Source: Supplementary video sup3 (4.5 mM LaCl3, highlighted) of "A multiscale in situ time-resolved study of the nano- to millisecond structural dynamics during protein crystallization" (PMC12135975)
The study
The authors follow salt-induced protein crystallization in solution with optical microscopy, light scattering and neutron methods, and compare the kinetics across conditions and techniques. There are no cells in the sample.

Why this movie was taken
To follow individual crystals over time by eye and measure their 2D-projected area. The sample is human serum albumin (75 mg/ml) with 4.5 mM LaCl3 in D2O, in a cavity microscope slide under a cover slip. It is filmed in bright-field transmission with 10x magnification, in a single panel; there is no fluorescent label. The paper says air bubbles lie within the observed area. Coloured outlines are the crystal boundaries identified in the analysis; the meaning of each colour is not stated. Images were acquired every 30 min and every tenth acquisition was analysed, so movie frames may be about 5 h apart, but this is not stated for the video. No clock or scale bar is evident in the frames supplied.

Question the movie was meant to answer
When and where do crystals appear in the field, and how does the outlined area of each change over time?

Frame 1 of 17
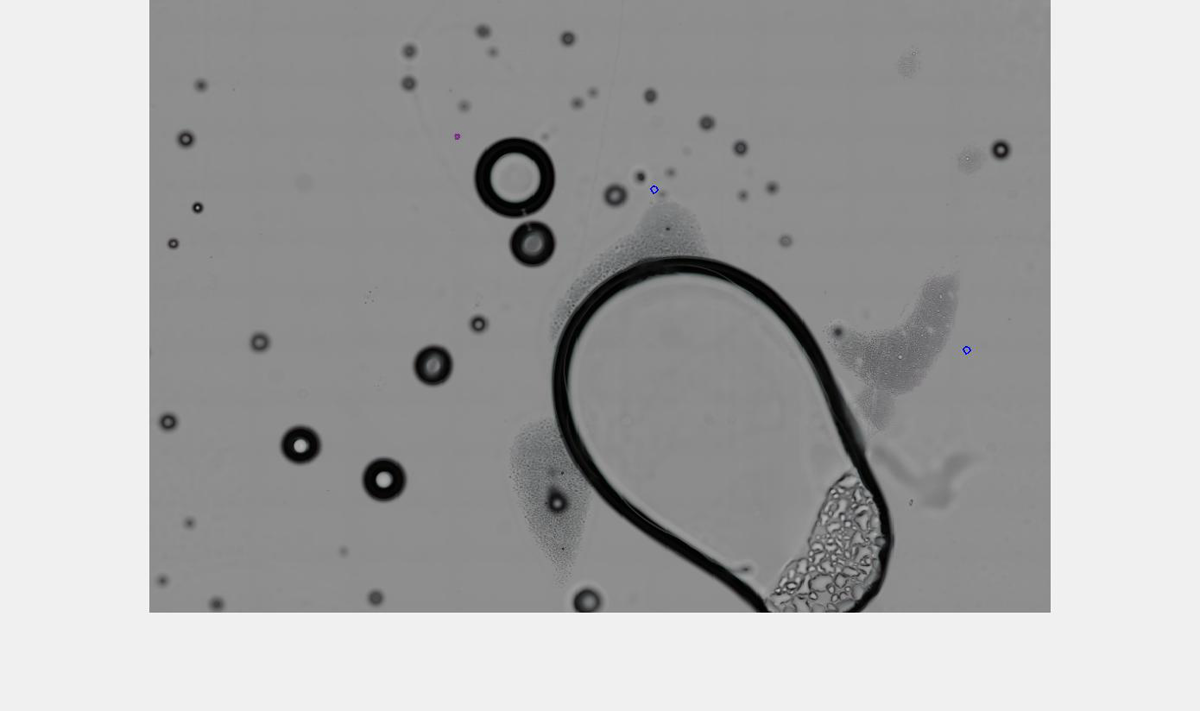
Human serum albumin is a roughly 66 kDa plasma protein that carries a net negative charge near neutral pH, about -9, so its molecules normally repel one another in solution. Trivalent cations such as La3+ are known from other work to bind surface carboxylates, weaken that repulsion and create attractive patches that can bridge neighbours; in albumin crystals grown with yttrium, though, most lattice contacts are protein to protein (PMC10698144). The resulting attraction can produce clusters, a protein-rich liquid phase or, when contacts become ordered, crystals. The experiment asks when albumin nuclei become visible crystals at 4.5 mM LaCl3, and how each then grows as it draws protein from solution.

At the start, nearly all the albumin appears to remain in the liquid, since most of the field between the air bubbles is featureless. Three tiny outlines are drawn, but only the one near the large round bubble marks a visible speck, probably a very young crystal. The one just beyond the crest of the biggest bubble and the one beyond the far-flank patch enclose featureless liquid, so they are not evidence of crystals. The finely granular patches around the biggest bubble may be protein-rich droplets or amorphous aggregate, but bright field cannot identify them. The coarse mosaic inside that bubble is probably liquid beaded on glass. The strongly dark-rimmed rings are air, so they should not be counted as crystals.

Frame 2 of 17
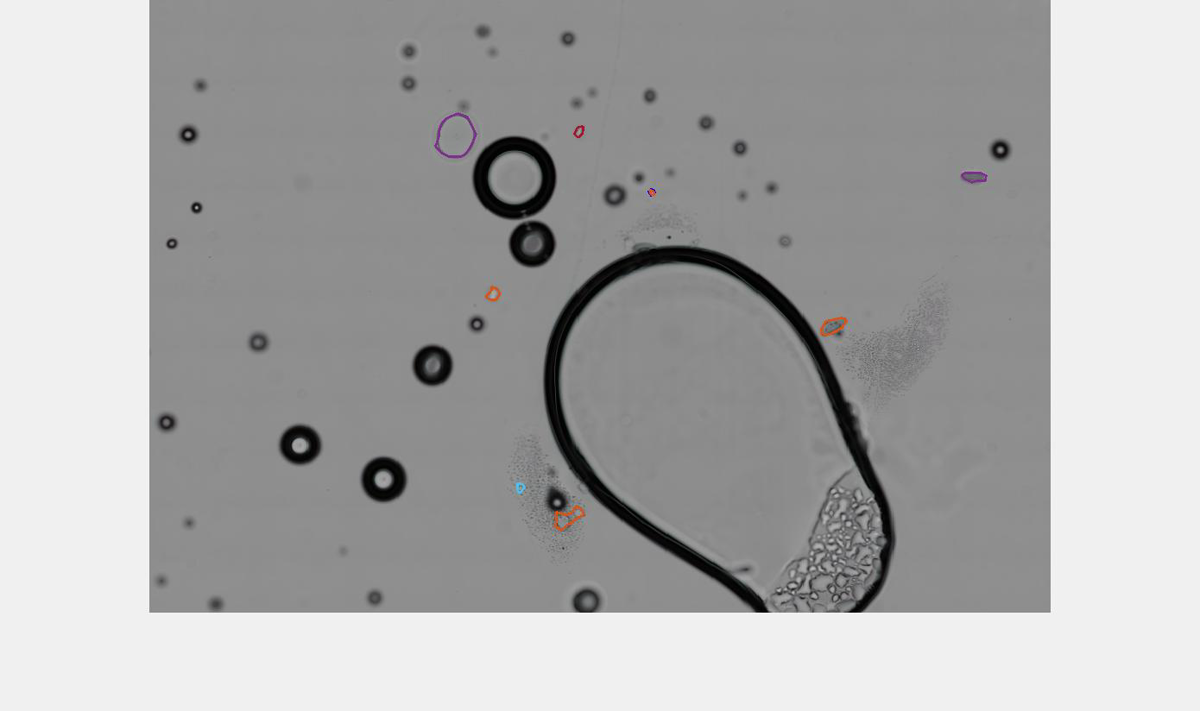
Albumin is now crystallizing at scattered sites: the outlined objects rise from three to about eight. The speck beside the large round bubble has become a far wider, rounded, low-contrast body, probably a thin crystal that took up protein steadily after nucleating early. Just beyond the biggest bubble's crest a speck is only now becoming visible, so the crystals differ in size mainly because they nucleated at different times. New outlines lie both in open solution and in or beside the granular patches, so nucleation does not require a patch. A pale body on the bubble's crest is not outlined yet, so the outline count is a minimum.

Meanwhile the granular patches have thinned and broken up, most strongly at the crest. If they are protein-rich droplets, they may be dissolving as crystals lower the surrounding albumin concentration, a pattern known from other protein systems. The biggest bubble has also expanded slightly, so shifting liquid or wetting is an alternative.

The outline beyond the far-flank patch is gone, and no body can be seen at that spot before or after, so no crystal has dissolved or moved there.

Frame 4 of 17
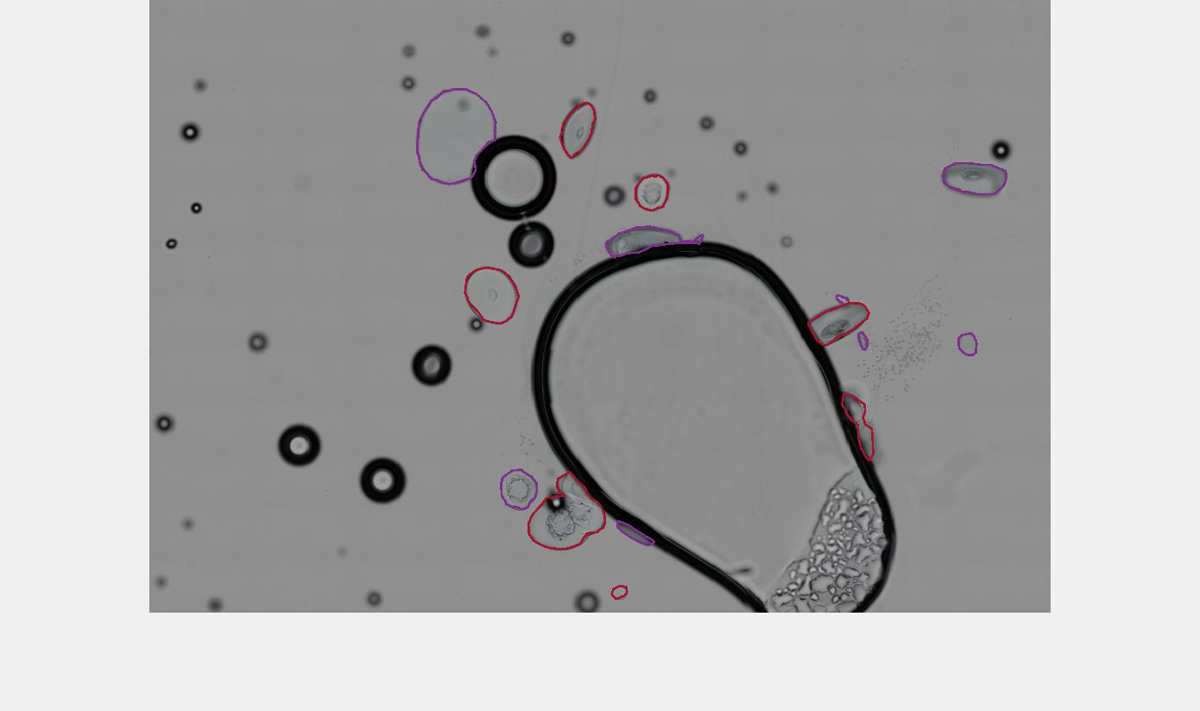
Albumin is now moving from solution into crystals across the field. Every crystal outlined earlier has grown several-fold in area. New ones bring the count to about fifteen, many along the biggest bubble's edge, so nucleation and growth overlap. One is an isolated crystal beyond the far-flank patch, at the spot that earlier carried an empty outline. The first half of this interval is about twice as long as the second (about 10 h against 5 h if acquisitions are 30 min apart). Allowing for that, most established crystals advance at a nearly constant rate; only the largest and the far-flank crystal against the bubble clearly slow, so general depletion of albumin does not show yet.

The granular material is nearly gone at the crest and near flank. On the far flank its grains become fewer and coarser, as if droplets merge or larger ones outlast smaller ones. It cleared around the near-flank crystals while fainter grains persisted farther out. This strengthens the idea that protein-rich droplets dissolve to feed crystals, although the bubble's continued spread could also disturb them.

Crystals that began within granular material have rough cores inside smooth rims, whereas the largest, in clear liquid, has only a tiny central dot, so the cores are probably engulfed droplets. The pale rounded and darker narrow bodies may be similar plates seen face-on and edge-on, so projected area would underestimate the latter.

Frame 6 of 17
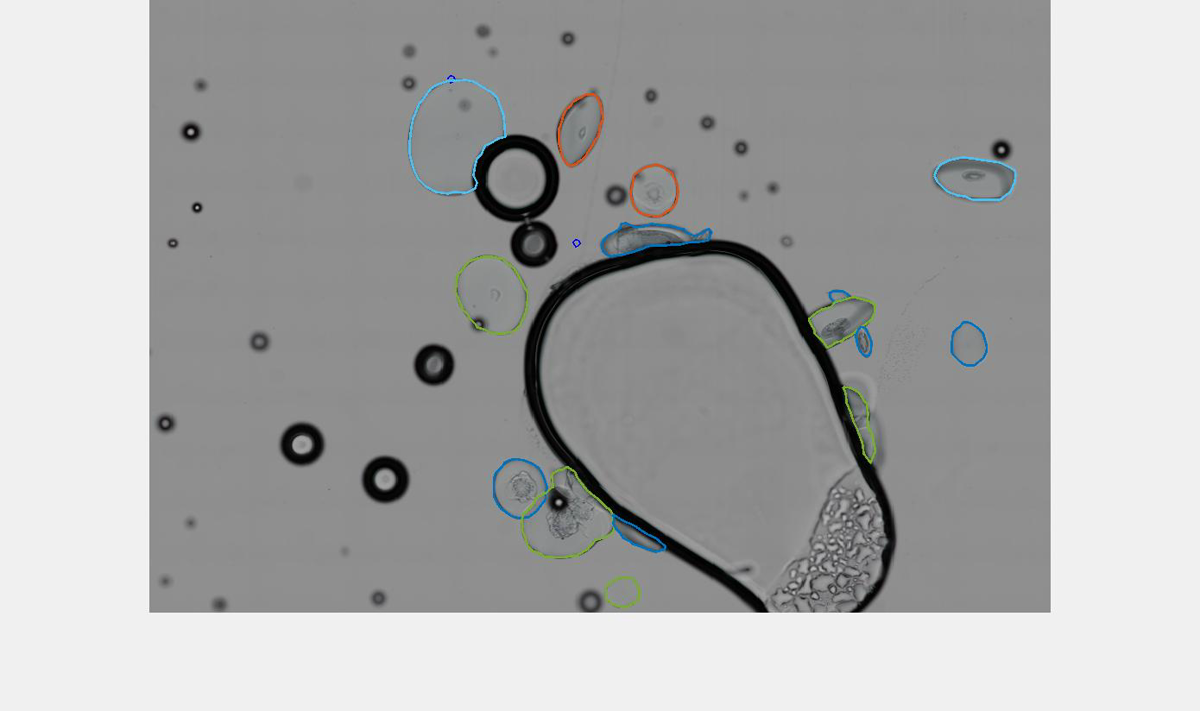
Albumin keeps adding to the existing crystals, and every crystal with a clear outline is larger. Their edges advance at similar rates whatever their size: the small isolated crystal beyond the far flank roughly quadruples in area, while the largest, beside the round bubble, gains about half. The size differences therefore probably reflect mainly when each nucleated, and attachment at the crystal surface may limit growth more than local supply. In the second half most crystals, from the largest to the young isolated one, widen by roughly a third less than in the first, as expected if dissolved albumin is starting to run down throughout the solution.

The far-flank grains have almost vanished, mostly in the first half, consistent with a dissolving protein reserve. Neighbouring near-flank crystals now touch or overlap, which may restrict further spreading.

Nucleation appears to be tapering: only two tiny outlines are new, neither with a convincing body. A grey flake on the biggest bubble's shoulder may be an unoutlined crystal. The far-flank edge crystal extends past its outline, so its measured area is unreliable.

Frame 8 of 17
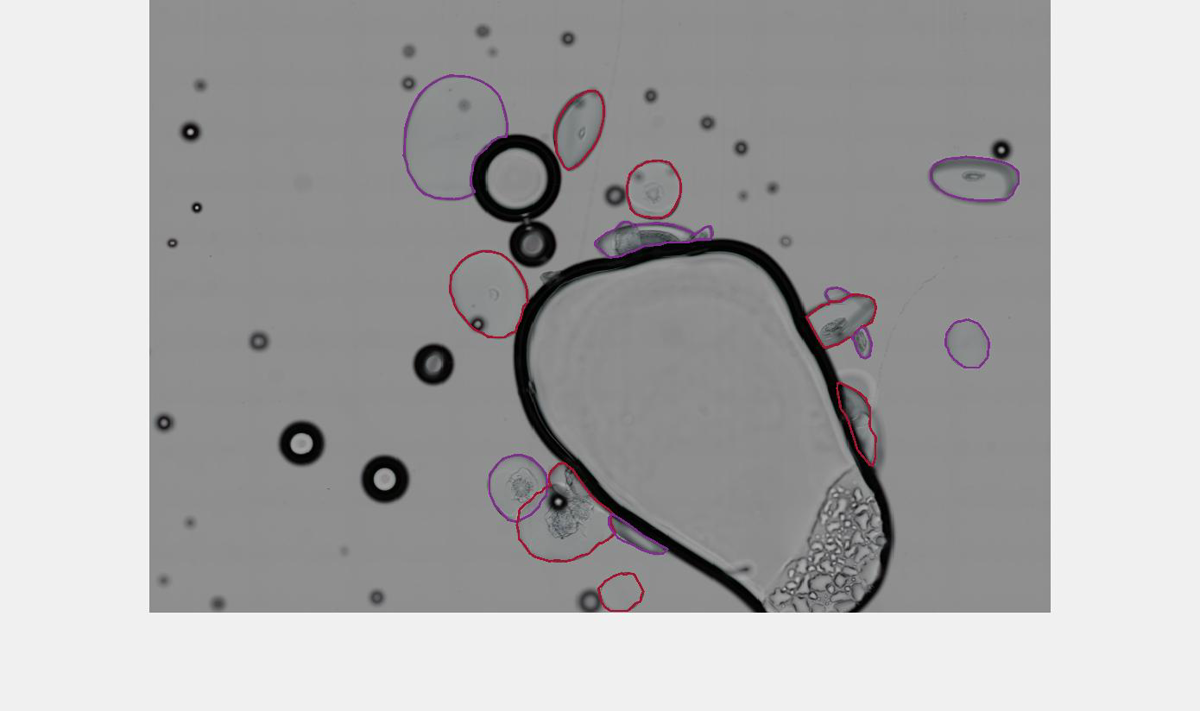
Crystal growth has slowed sharply across the field, with albumin still attaching but at a much lower rate. The isolated crystal beyond the far flank, which earlier quadrupled in area, now gains only about a third, and the largest gains roughly 15%. Edge advance remains similar across crystal sizes. Because crystals of every size and age slow together, falling supersaturation throughout the solution is the likeliest cause. The last faint grains on both flanks have disappeared, so if they were protein-rich droplets, that visible reserve is spent.

No new crystal is confirmed. The two tiny outlines noted earlier vanished without leaving a body, so they were probably false detections; nucleation has probably stalled because it needs higher supersaturation than growth. The shoulder flake persists unoutlined. The biggest bubble's near edge has advanced to touch the neighbouring pale crystal, which may block further spreading there.

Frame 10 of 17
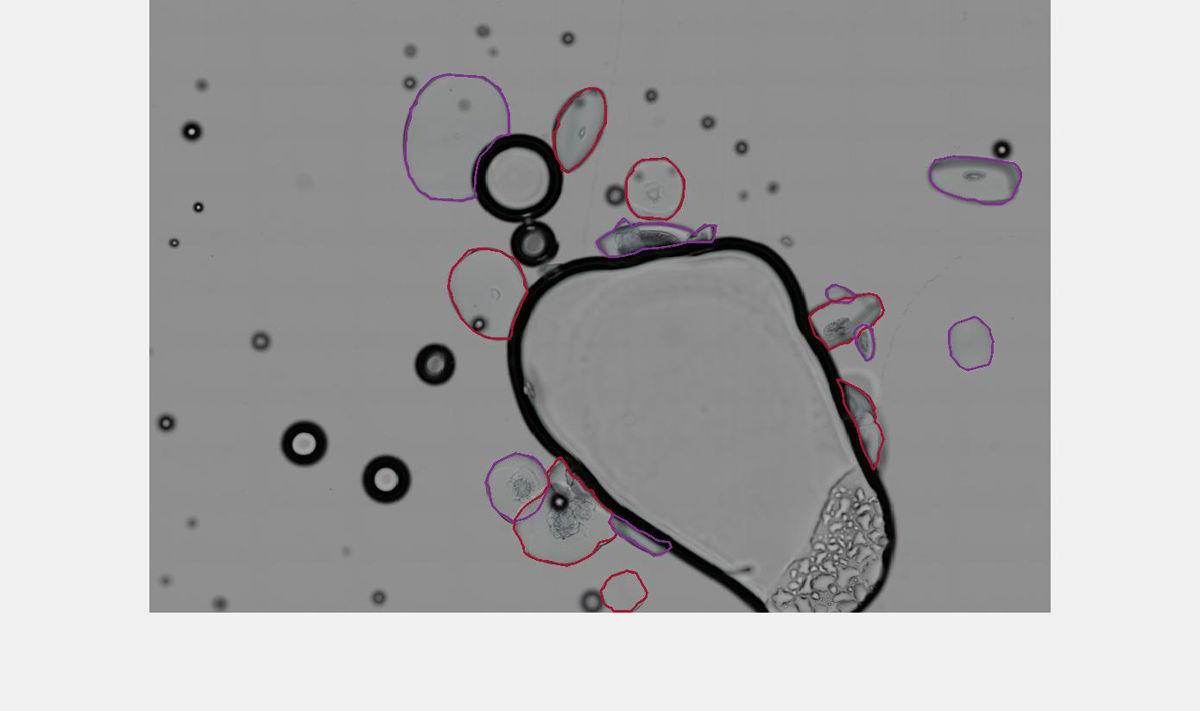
Albumin crystallization is approaching a standstill, and as growth slows to a creep the crystals begin to show straight faces. The largest crystal, beside the round bubble, gains just a few percent in outlined area, but its rounded top flattens. The isolated one beyond the far flank gains roughly a tenth, close to the uncertainty of tracing so faint an edge, and acquires straight edges at opposite ends. The rounded crystal beyond the crest also flattens. Facets are expected when supersaturation is low and molecules attach selectively at slow-growing faces. No new crystal is confirmed in open solution or along the bubble, and none clearly dissolves. This fits dissolved albumin falling toward its solubility, although surface poisoning by misattached protein could also slow growth. Small crystals persist beside large ones, so there is no sign of ripening, in which large crystals grow at the expense of small ones.

Larger apparent gains at the far flank and crest are partly redrawn boundaries, so those curves are weak evidence of growth. The biggest bubble keeps spreading on its near shoulder, pressing against the pale crystal and the unoutlined flake there; this is gas movement, not crystallization.

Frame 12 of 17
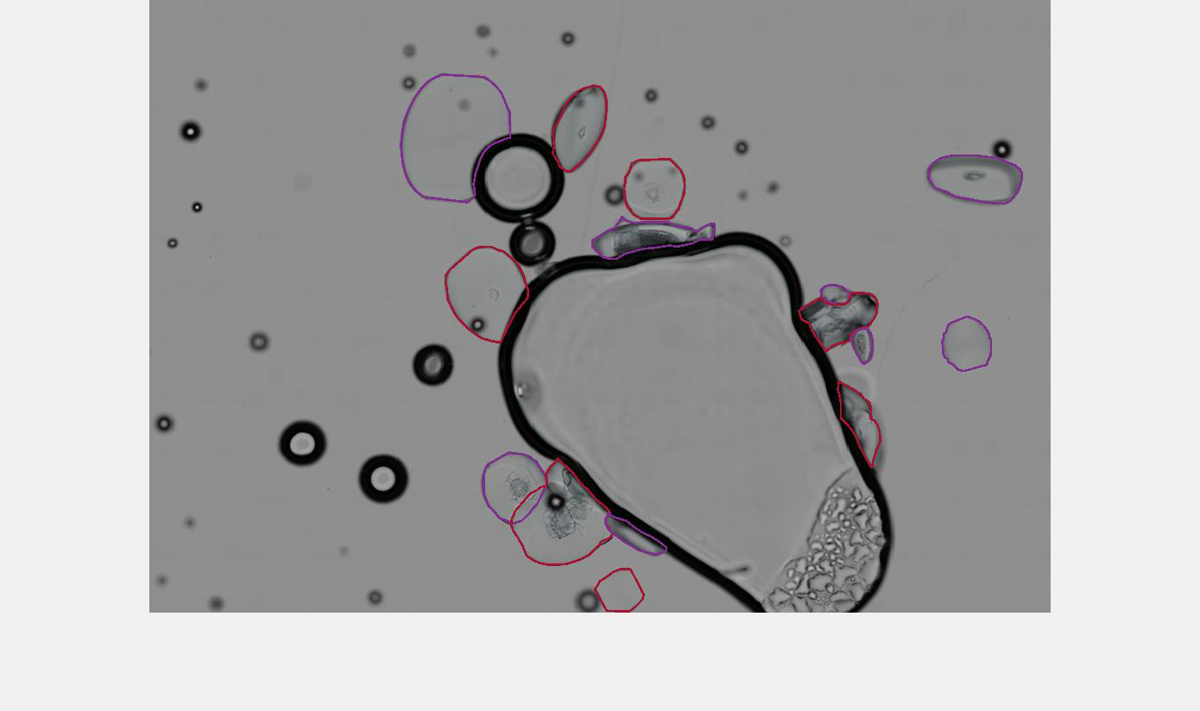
The crystal attached to the biggest bubble's upper far flank has cracked. In the first half of the interval a network of dark lines crosses its previously clear body at once, starting around its rough core and beside its small neighbour; in the second half further damage darkens its base and tip. The crystal and its two neighbours barely move, and the bubble's edge stays pinned where it touches them while bulging slightly outward just above. The damage is therefore a fracture of the lattice, not growth, and nothing here shows the bubble pulling it. Stress from the pinned bubble edge, internal strain or a slow change in the solution could each be the cause. Its projected area may now change without protein being gained or lost.

Otherwise albumin crystals are close to balance with the surrounding solution, as no new crystal persists and none is seen dissolving. The largest again gains only a few percent, while its flattened ends and those of the isolated crystal sharpen into clearer facets. The isolated one is perhaps 15% larger by outline, but its own edge hardly advances, so most of that is tracing. The crest crystal's outline loses and regains one end while the body stays intact, which is also tracing. The bubble's near flank keeps advancing.

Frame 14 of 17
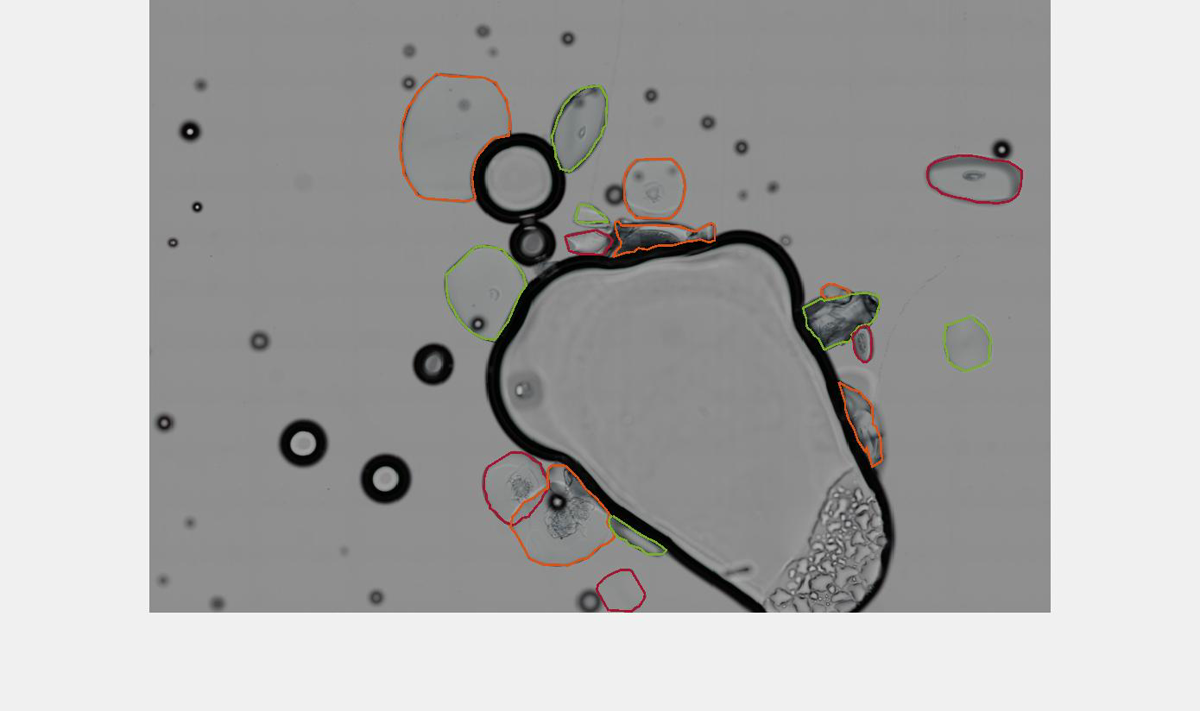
Albumin crystals are now being broken rather than built. In the first half of the interval, the crest crystal's pale end breaks away from its darker body, and two small pieces lie just beyond its former tip, one in line and one slightly outward. They barely move afterward, so this was a fracture followed by rest. The unhighlighted version of the movie, which has more frames, shows a crack across the pale end first and the pieces parting a few hours later if its frames are 30 min apart. A visible seam already separated the pale end from the body and may have been a weak junction. Lattice contacts in protein crystals are generally weak. The bubble's edge beneath this crystal hardly moved, so a push from the bubble is not seen; internal stress or a slow solution change is as likely. The two extra outlines are therefore most likely fragments, not new nuclei.

The cracked upper far-flank crystal darkens further toward its tip, and a second crystal lower on the same flank now develops dark streaks of its own. Several crystals failing in turn suggests a shared cause. The bubble bulges along its near side but stays indented at the near-flank pair, which may be pinning its edge.

Elsewhere, the largest and isolated crystals hold their area within tracing error, so net growth has essentially stopped.

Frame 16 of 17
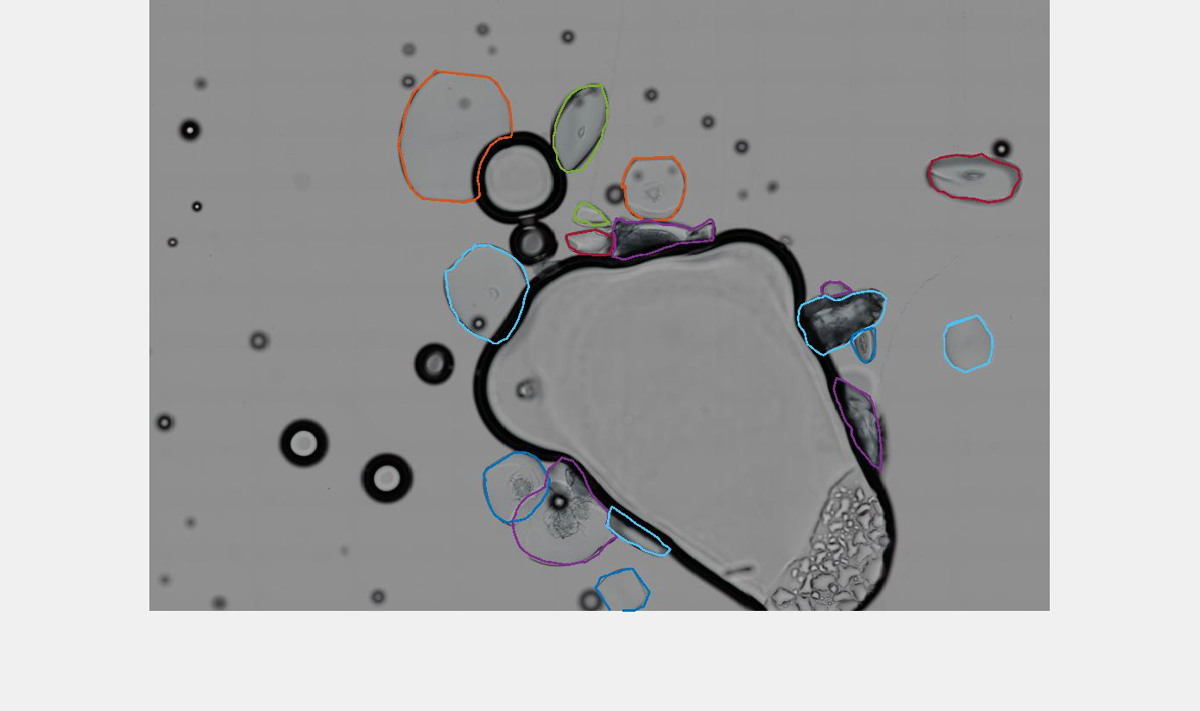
Albumin remains near balance with the solution: the largest crystal and the isolated one keep their area within tracing error, and no new crystal appears. What still changes is the state of the existing crystals. The two fragments at the crest stay where they landed, neither drifting nor visibly regrowing, which fits a single break in a solution with little supersaturation left.

The cracked upper far-flank crystal darkens further, mainly in the second half, and its outline reaches closer to the bubble. More cracking or redrawing explains this better than fresh protein uptake. The lower far-flank crystal also breaks up: its few streaks become a dense network and its outer margin turns dark and ragged. The bubble continues to bulge on its near side, and its upper far edge creeps slightly outward rather than retreating.

By the end, a thin dark streak also runs from one end of the elongated crystal far beyond the far flank, probably a crack. Because this crystal stands well clear of the biggest bubble, stress from that bubble is unlikely to explain all the damage. Internal strain or a slow solution change, such as evaporation, could also be damaging these solvent-rich lattices, though one late appearance cannot settle it.

